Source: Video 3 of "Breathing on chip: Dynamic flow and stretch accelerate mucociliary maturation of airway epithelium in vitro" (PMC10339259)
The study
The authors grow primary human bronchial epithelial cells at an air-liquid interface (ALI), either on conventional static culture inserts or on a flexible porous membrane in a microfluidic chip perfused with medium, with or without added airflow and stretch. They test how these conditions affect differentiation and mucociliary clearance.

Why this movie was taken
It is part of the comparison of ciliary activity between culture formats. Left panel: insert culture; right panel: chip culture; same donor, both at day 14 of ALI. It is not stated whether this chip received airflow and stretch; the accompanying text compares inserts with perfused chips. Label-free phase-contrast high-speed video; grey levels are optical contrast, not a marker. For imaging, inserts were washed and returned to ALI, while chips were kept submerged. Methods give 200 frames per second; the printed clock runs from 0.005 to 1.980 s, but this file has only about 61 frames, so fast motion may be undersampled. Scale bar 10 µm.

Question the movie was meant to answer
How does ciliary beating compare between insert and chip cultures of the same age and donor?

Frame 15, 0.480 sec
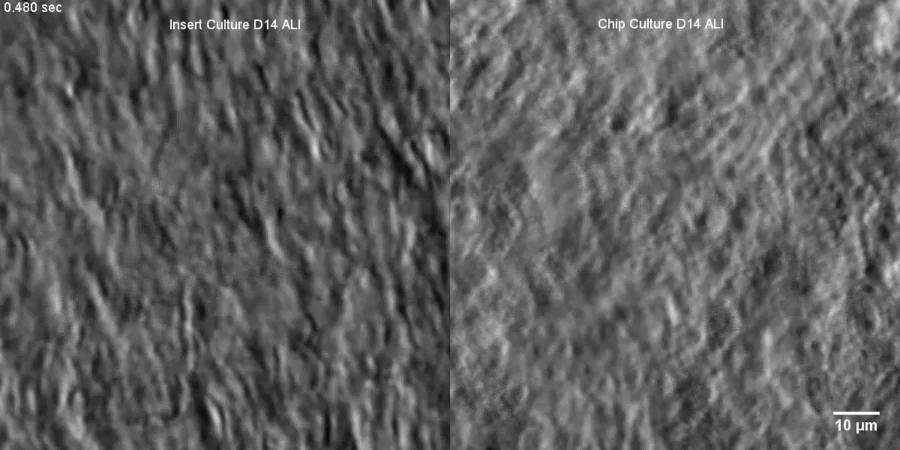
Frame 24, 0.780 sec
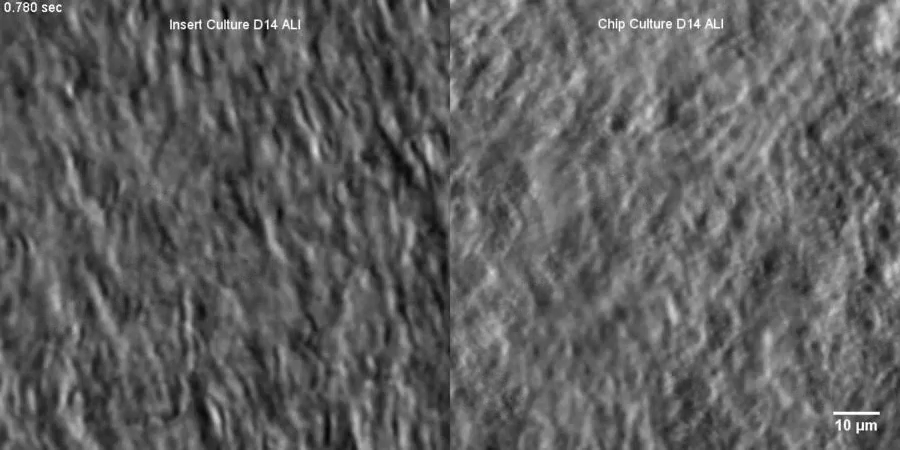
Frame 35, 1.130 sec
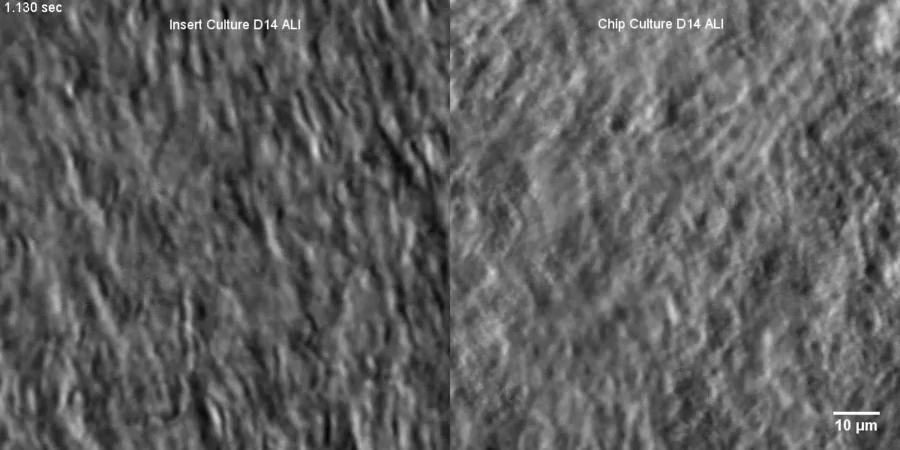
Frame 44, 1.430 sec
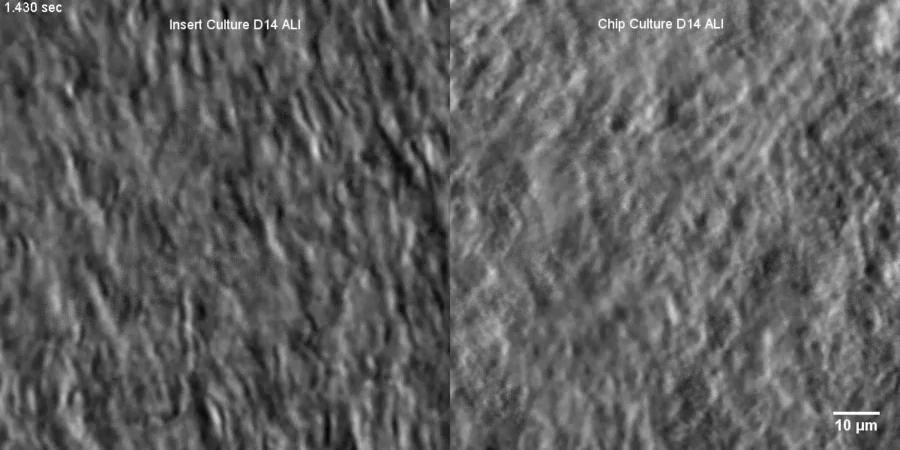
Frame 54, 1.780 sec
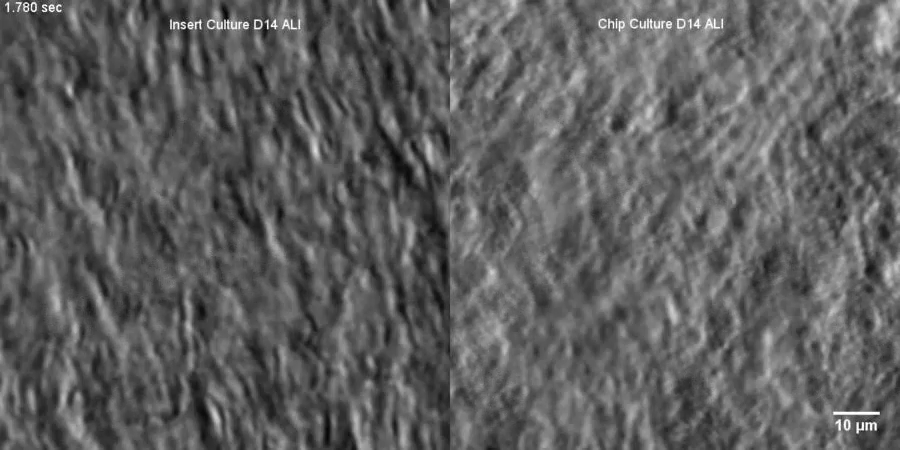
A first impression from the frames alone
Two sites in one chip patch darken alternately, about half a beat apart. Seen: the kymograph has two flickering bands. The lower band darkens near frames 11, 15, 18-19, 26, 30, 33-34, 37-38, 41, 49, 53 and 57. The upper band darkens mostly between those times, near frames 9, 13, 17, 24-25, 28, 32, 35, 39, 43, 51 and 58-59. From the scale of the line, the bands are roughly 5-7 µm apart and the active zone is about 11-12 µm long. The notes treat the patch as one unit with a single phase and leave stroke direction open. Inference: either a bundle of cilia sweeps between two end positions, which would give a stroke axis and an amplitude near one cilium length, or a metachronal phase gradient with a half-wavelength of several µm crosses one cell. A border between two neighbouring cells beating in antiphase is a third option. The upper band is fainter and seems to miss some cycles, for example near frames 20 and 47.

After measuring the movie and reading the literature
Two parts of one ciliary patch rock oppositely
In one of the beating patches examined in an airway chip, two spots 4.6 µm apart darken in turn because lines in the upper and lower parts of the patch swing sideways about 0.4 of a beat out of step, but whether these parts are two cells, two tufts of one cell, or two ends of one moving tuft cannot be told.

What cannot be tested comes first: with no membrane label and about four frames per beat, the number of cells and the cause of the offset stay open. 

The alternation itself is real in the one patch named. Two sites 4.6 µm apart darken at about 7.9 Hz, 11 and 13 times in 61 frames and never together, 0.42 beat apart (0.35-0.49). Printed clock times were used because frames are unevenly dropped. Three of four weak upper beats had no frame near the trough; one was sampled and is weak. The zero-lag correlation is only -0.28, since events are brief. Oblique phase boundaries in raw pixels argue against codec blocks. 

The sites belong to a larger pattern of at least five narrow stripes of alternating phase. I first took this for one tuft rocking in unison. Tracking row by row does not support that. In all rows y 390-414 the dark line is furthest left at phase 0.61-0.65; in rows y 366-378 it is furthest left near 0.2 by centroid. The change happens within about 2.6 µm, with almost no motion between. Kymographs and a separate flow estimate agree. The upper swing is small, and one of the two estimators is not above its null in two rows and only equals it in a third. 

So each site darkens when its local line swings left, and the two parts swing about 0.4 beat out of step. Two adjoining cells or two tufts explain this most simply (about 50%). One tuft that pivots, bends or loops is close behind (about 35%): still rows between opposite movements look like a pivot, although a rigid pivot would give exactly half a beat. A short travelling wave fits poorly, but the right of the patch has a different phase, and rocking carried by a wave near 60 µm would pass my standing-index test. A bundle sweeping between the sites is unlikely: lines move at most about 1.1 µm, similar to isolated mouse cilia. 

The claim goes no further than one patch. Antiphase pairs exceed chance in 10 of 14 active windows and fall below in 4; 8 of 14 windows look standing and 5 of 14 do not, with insert and chip overlapping. No other movie opened shows beating. 

All five figures were opened, and the text passages searched; they give frequency and density, not phase. Supplementary figure pages could not be displayed. Phase mapping is known, as is different beat timing in neighbouring airway cells. What remains new is one example of a sharp step inside a cell-sized patch.

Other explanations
1. One tuft whose two ends appear to move oppositely (pivoting, bending or looping stroke): about 35%. For: near-zero motion at y 381 between opposite movements, as at a pivot; shared 7.9 Hz. Against: a rigid pivot predicts exactly 0.5 cycle, while the site offset is 0.42 (0.35-0.49); a looping stroke does not require 0.5 and is not excluded. My first reading, the whole patch rocking together, is not supported: the upper and lower parts reach left at different times. 
2. Travelling wave graded across the patch: about 10%. For: the right-hand region has another phase axis (0.172 against -0.132 cycle, modulo 0.5) and lower index, 0.57; upper index is 0.68. Rocking carried by a 60 µm wave still gives index 0.80 (0.74-0.87), overlapping the patch value 0.87 (0.79-0.90), so long waves are not excluded. Against: flat phase on either side of a step; simulated waves of 3.7-10 µm give 0.02-0.12, and rocking on 10-30 µm waves averages 0.20-0.48. 
3. One bundle sweeping from one site to the other: about 4%. Against: tracked lines move at most about 1.1 µm sideways, sites are 4.6 µm apart. 
4. Compression or frame dropping: about 1%. Against: oblique phase boundaries in raw pixels crossing block edges. The step does lie near a 16-pixel row (y 384), but both parts have their own horizontal line motion.

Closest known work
Nearest: PMC9940908 (opened). Same: per-pixel Fourier phase maps of multiciliated epithelium from light transmission. Differs: zebrafish nose and tissue-scale travelling waves. 
PMC7468155 (opened): beat start differs between ciliated cells in close proximity, stained airway epithelium; the closest biological match if the patch is two cells. Differs: no fixed offset given in the passages read. 
PMC11312401 (opened): isolated mouse tracheal cilia, bend distance 0.6-1.5 µm, 1 µm at 7 Hz; similar swing size. Differs: single cilia. 
PMC3607980 (opened): pixel-intensity readout of beat frequency, no phase. 
PMC8827335 (opened): disordered airway metachronal field, correlation lost within a wavelength, tissue scale. 
PMC6467870 (opened): coordination in patchy human ALI cultures by multi-DDM. 
Left as new: one example of a sharp, stable 0.42-beat step within a cell-sized patch.

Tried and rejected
Whole patch rocking in unison: my first reading, withdrawn after row-by-row tracking. Standing index as proof against waves: fails for waves of about 60 µm. Index across windows: 8 of 14 are 0.75 or more and 5 of 14 are below 0.5, overlapping between insert and chip, so no general or format claim. Antiphase pairs as a distinctive sign: near or below chance in several windows. Mean-image gradient fit: not specific. Uniform 30 Hz timing: similar peak, but clock times used.

